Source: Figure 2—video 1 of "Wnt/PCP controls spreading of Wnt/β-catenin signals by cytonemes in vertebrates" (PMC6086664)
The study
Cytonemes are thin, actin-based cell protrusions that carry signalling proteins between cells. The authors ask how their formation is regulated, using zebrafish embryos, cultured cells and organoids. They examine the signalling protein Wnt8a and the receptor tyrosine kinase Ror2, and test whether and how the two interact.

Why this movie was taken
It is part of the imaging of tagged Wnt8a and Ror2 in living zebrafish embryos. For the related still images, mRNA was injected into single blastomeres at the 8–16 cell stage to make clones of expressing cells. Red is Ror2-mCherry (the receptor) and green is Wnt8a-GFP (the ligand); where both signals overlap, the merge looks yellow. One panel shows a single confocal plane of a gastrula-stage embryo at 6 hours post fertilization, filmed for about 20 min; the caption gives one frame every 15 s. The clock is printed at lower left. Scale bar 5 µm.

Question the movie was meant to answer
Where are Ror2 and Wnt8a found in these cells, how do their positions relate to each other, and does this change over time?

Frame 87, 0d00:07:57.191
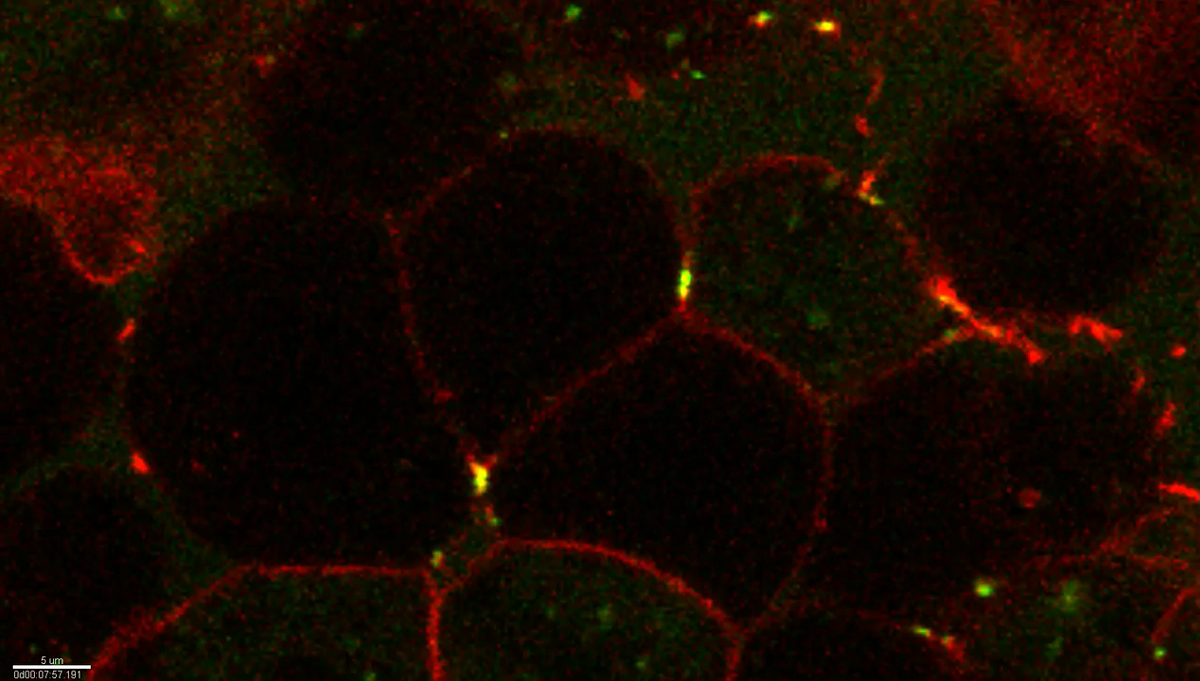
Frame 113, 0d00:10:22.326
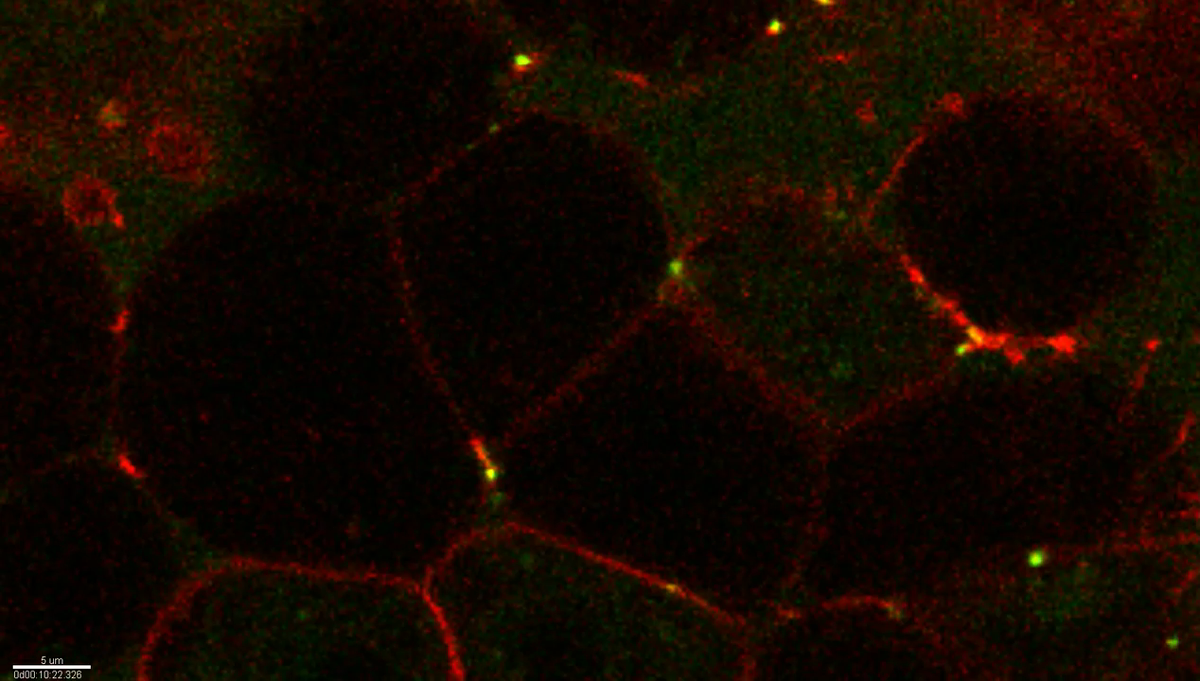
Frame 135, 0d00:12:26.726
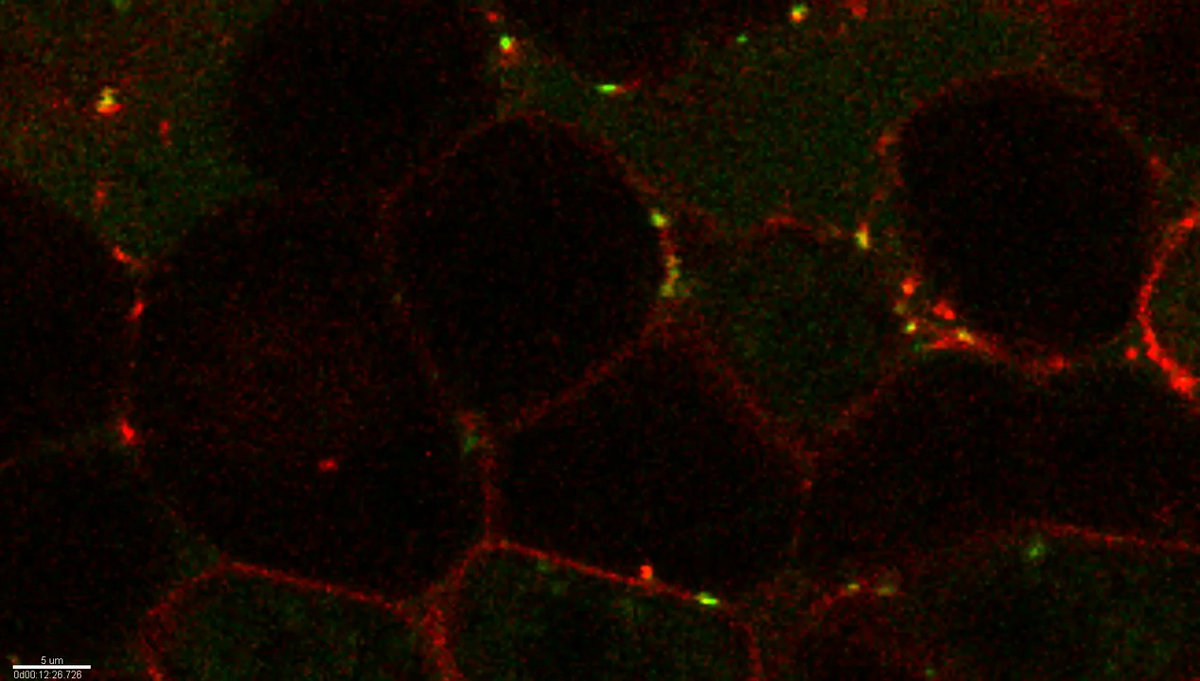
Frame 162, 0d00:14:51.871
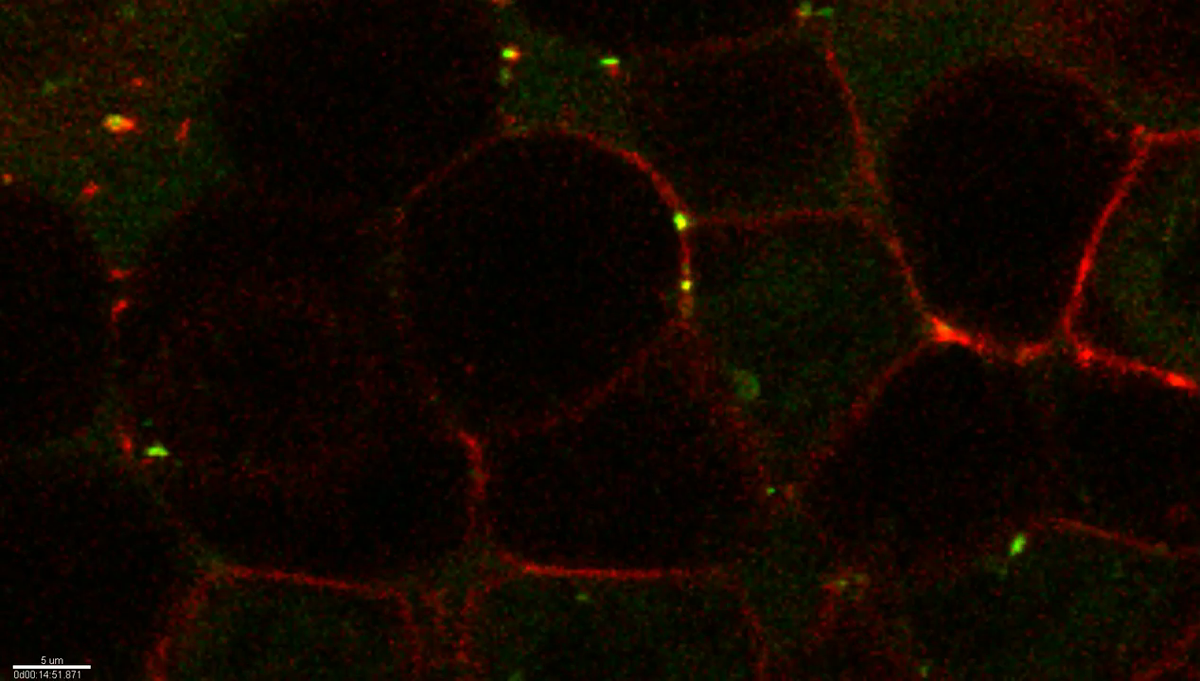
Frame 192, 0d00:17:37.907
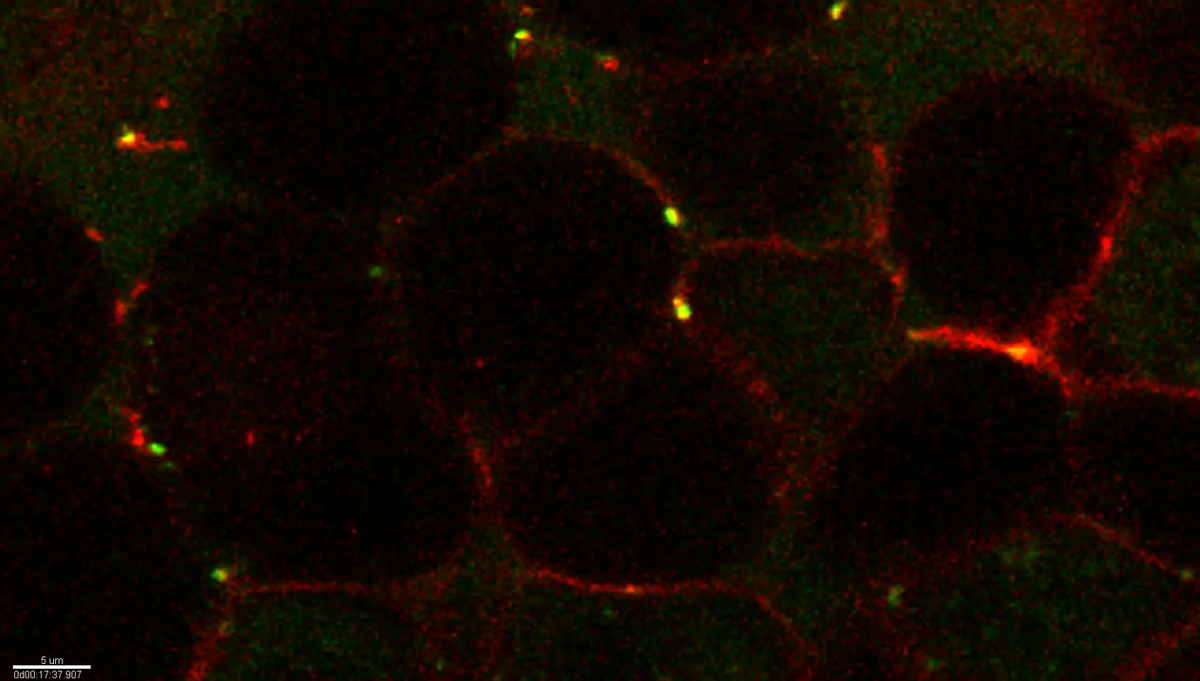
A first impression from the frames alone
A Wnt8a spot with little Ror2 lasts about as long as the shared clusters, vanishes, and a similar spot returns at the same place. Seen: a compact, bright Wnt8a spot with at most weak Ror2 is present in every sheet from about 7:15 (frame 80) to 14:51 (frame 162). It dims around 11:45-12:26 and brightens again. It is absent by 15:12 (frame 165). A Wnt8a-rich cluster appears within roughly 1 µm of the same place at 19:00 (frame 207) and lasts to the end. The notes describe only the last episode. Inference: at this spot persistence does not need visible Ror2, so co-receptors, glypicans, a secretory hotspot or a docked endosome could hold ligand just as long. Return to the same place suggests a fixed site that refills or moves in and out of the plane. It is a useful counterexample to reading long life as the result of Ror2 pairing.

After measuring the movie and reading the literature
The "Ror2-poor" Wnt8a spot starts with Ror2
One long-lasting spot of the signal protein Wnt8a, first read as nearly free of the receptor Ror2, has a matching Ror2 spot in its first minutes, so it is not a clean example of Wnt8a persisting without Ror2; why it later fades, vanishes and returns cannot be settled from one optical plane.

What cannot be tested comes first. There is no z-stack, no single-colour control and no organelle, surface or glypican marker, so why this spot persists, vanishes and returns stays open. Everything concerns one spot in one movie.

The first reader saw a bright Wnt8a spot at the edge of a Wnt8a-hazy cell, took it as poor in Ror2, and proposed that Wnt8a can persist without visible Ror2, perhaps at a fixed site. The time course is right: it appears at about 7 min, dims near 12-13 min, recovers, is lost between 14.9 and 15.2 min, and a green spot is back from about 18.7-19.0 min. The movie contains only 58 distinct images.

The central word, Ror2-poor, fails for the first phase. In the red channel a compact Ror2 spot coincides with Wnt8a, brighter than any equal patch around it in 12 of 12 images. This survives removal of a green share of 0.16 (12/12) or 0.28 (10/12), but not 0.40 (3/12). The red/green ratio is nevertheless low, 0.53 against 0.88 for other bright puncta. In the later phases the ratio is 0.36 and 0.28, and the red no longer survives the 0.28 subtraction (0/4 and 0/4), so the reader may be right there. The spot is therefore not a clean counterexample.

Movement through the optical plane is my preferred cause, at about 55%. Both colours vary together, adjacent membrane red follows the green (r=0.71), and the hooked membrane end on which the spot sat is not seen when it vanishes. Against this, adjacent red drops only modestly at that moment (56 to 44), no general focus jump is seen, and bleaching contributes. The spot also moves about 4 um relative to tissue, which I first had wrong.

The return is ambiguous. It lies within a diffuse, lobed green patch, suggesting another object. Yet after drift correction it is only about 0.3-0.5 um from where the first was lost. Returns this near occur for 12 of 61 ended tracks, no more than at shuffled places (22%), so it shows no special site.

The wider idea is undecided: 1 of 10 tracks lasting 6 min or more is Ror2-poor, and may be internal. My lifetime comparison failed its positive control.

The paper says the proteins "predominantly" co-localise, shows incomplete correlation, and shows Wnt8a clusters without added Ror2. Wnt8 puncta lasting 30 min are printed for Xenopus (PMC8139832).

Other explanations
1. Same object or fixed site that returns or refills (about 30%). For: drift-corrected return within about 0.3-0.5 um; lies in a Wnt8a-hazy cell. Against: moves about 4 um beforehand; returns within 1 um and 5 min follow 12 of 61 track ends (20%), versus 22% at shuffled places, so one return carries little weight. The refilling cause is untested.

2. Ror2-independent holding by glypican or another co-receptor (15% for the later phase, 5% for the whole life). For: low R/G in all three phases; red in the later phases does not survive subtraction of 0.28 of green (0/4, 0/4). Against: Ror2 was present in the first 4-5 min. No glypican marker.

3. Endocytosis at about 15 min (15%). For: one-step loss; Wnt8 puncta can be internalised within seconds (PMC5719454). Against: hooked membrane end not seen in the same image; no surface marker.

4. Red is spectral bleed-through or video colour spread (10% in first phase, about 40% in later phases). For: passages read in the Methods name SP5/SP8 and Imaris but give no channel-separation detail. Against: a track at R/G 0.16 limits it in this movie; colour spread is 0.02-0.05 in simulation.

5. mCherry bleaching as a cause of the greener later phases (contributory). Mean red falls 34 to 18, green 9.7 to 8.2; other puncta remain redder.

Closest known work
NEAREST: PMC8139832 (opened at passages). Wnt8 puncta at Xenopus cell boundaries persist for 30 min, in a fusion-protein experiment with no tagged Ror2 described in those passages. Same: long-lived Wnt8 puncta. Differs: species, projected z-stacks, no Ror2 channel. Left as new: only the history of one zebrafish spot with a Ror2 channel, which does not give a conclusion.

PMC5719454 (opened at passages): Wnt8 puncta associate with N-sulfo-rich heparan sulfate clusters and can be internalised within seconds; differs in species and lacks Ror2.
PMC3888416 (opened at passages): zebrafish Wnt8a-Venus membrane puncta, some at filopodia tips for several minutes; no Ror2.
PMC10764289 (opened at passages): Wnt5b-Ror2 complexes maintained in transport in zebrafish; other ligand.
PMC4163645 (abstract only): Wnt-Fz-Lrp6 signalosome endocytosis in zebrafish.

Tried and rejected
Came out against me: "moves with its surroundings", stated in my first version, is wrong (registration recovered a known shift of -5,+6 px as -4.6,+5.6). The return is closer after drift correction than before. Later-phase red fails the stricter bleed-through subtraction. The lifetime test failed its positive control. One Ror2-poor 6 min track does exist.

Rejected explanations: repeated frames as false persistence (spot spans over 20 distinct images); chroma loss (0.02-0.05); whole-frame focus jump at 162-165.

Technical failures: full-length Fig. 4 tracks were printed text, masked later; named-cluster comparison found no seeds, replaced by all bright puncta; part of a check and all of a check stopped on code errors, rerun in a check.

Cannot be run here: z-stack, surface-versus-internal ligand, Golgi, Rab or glypican markers, single-colour bleed-through controls.

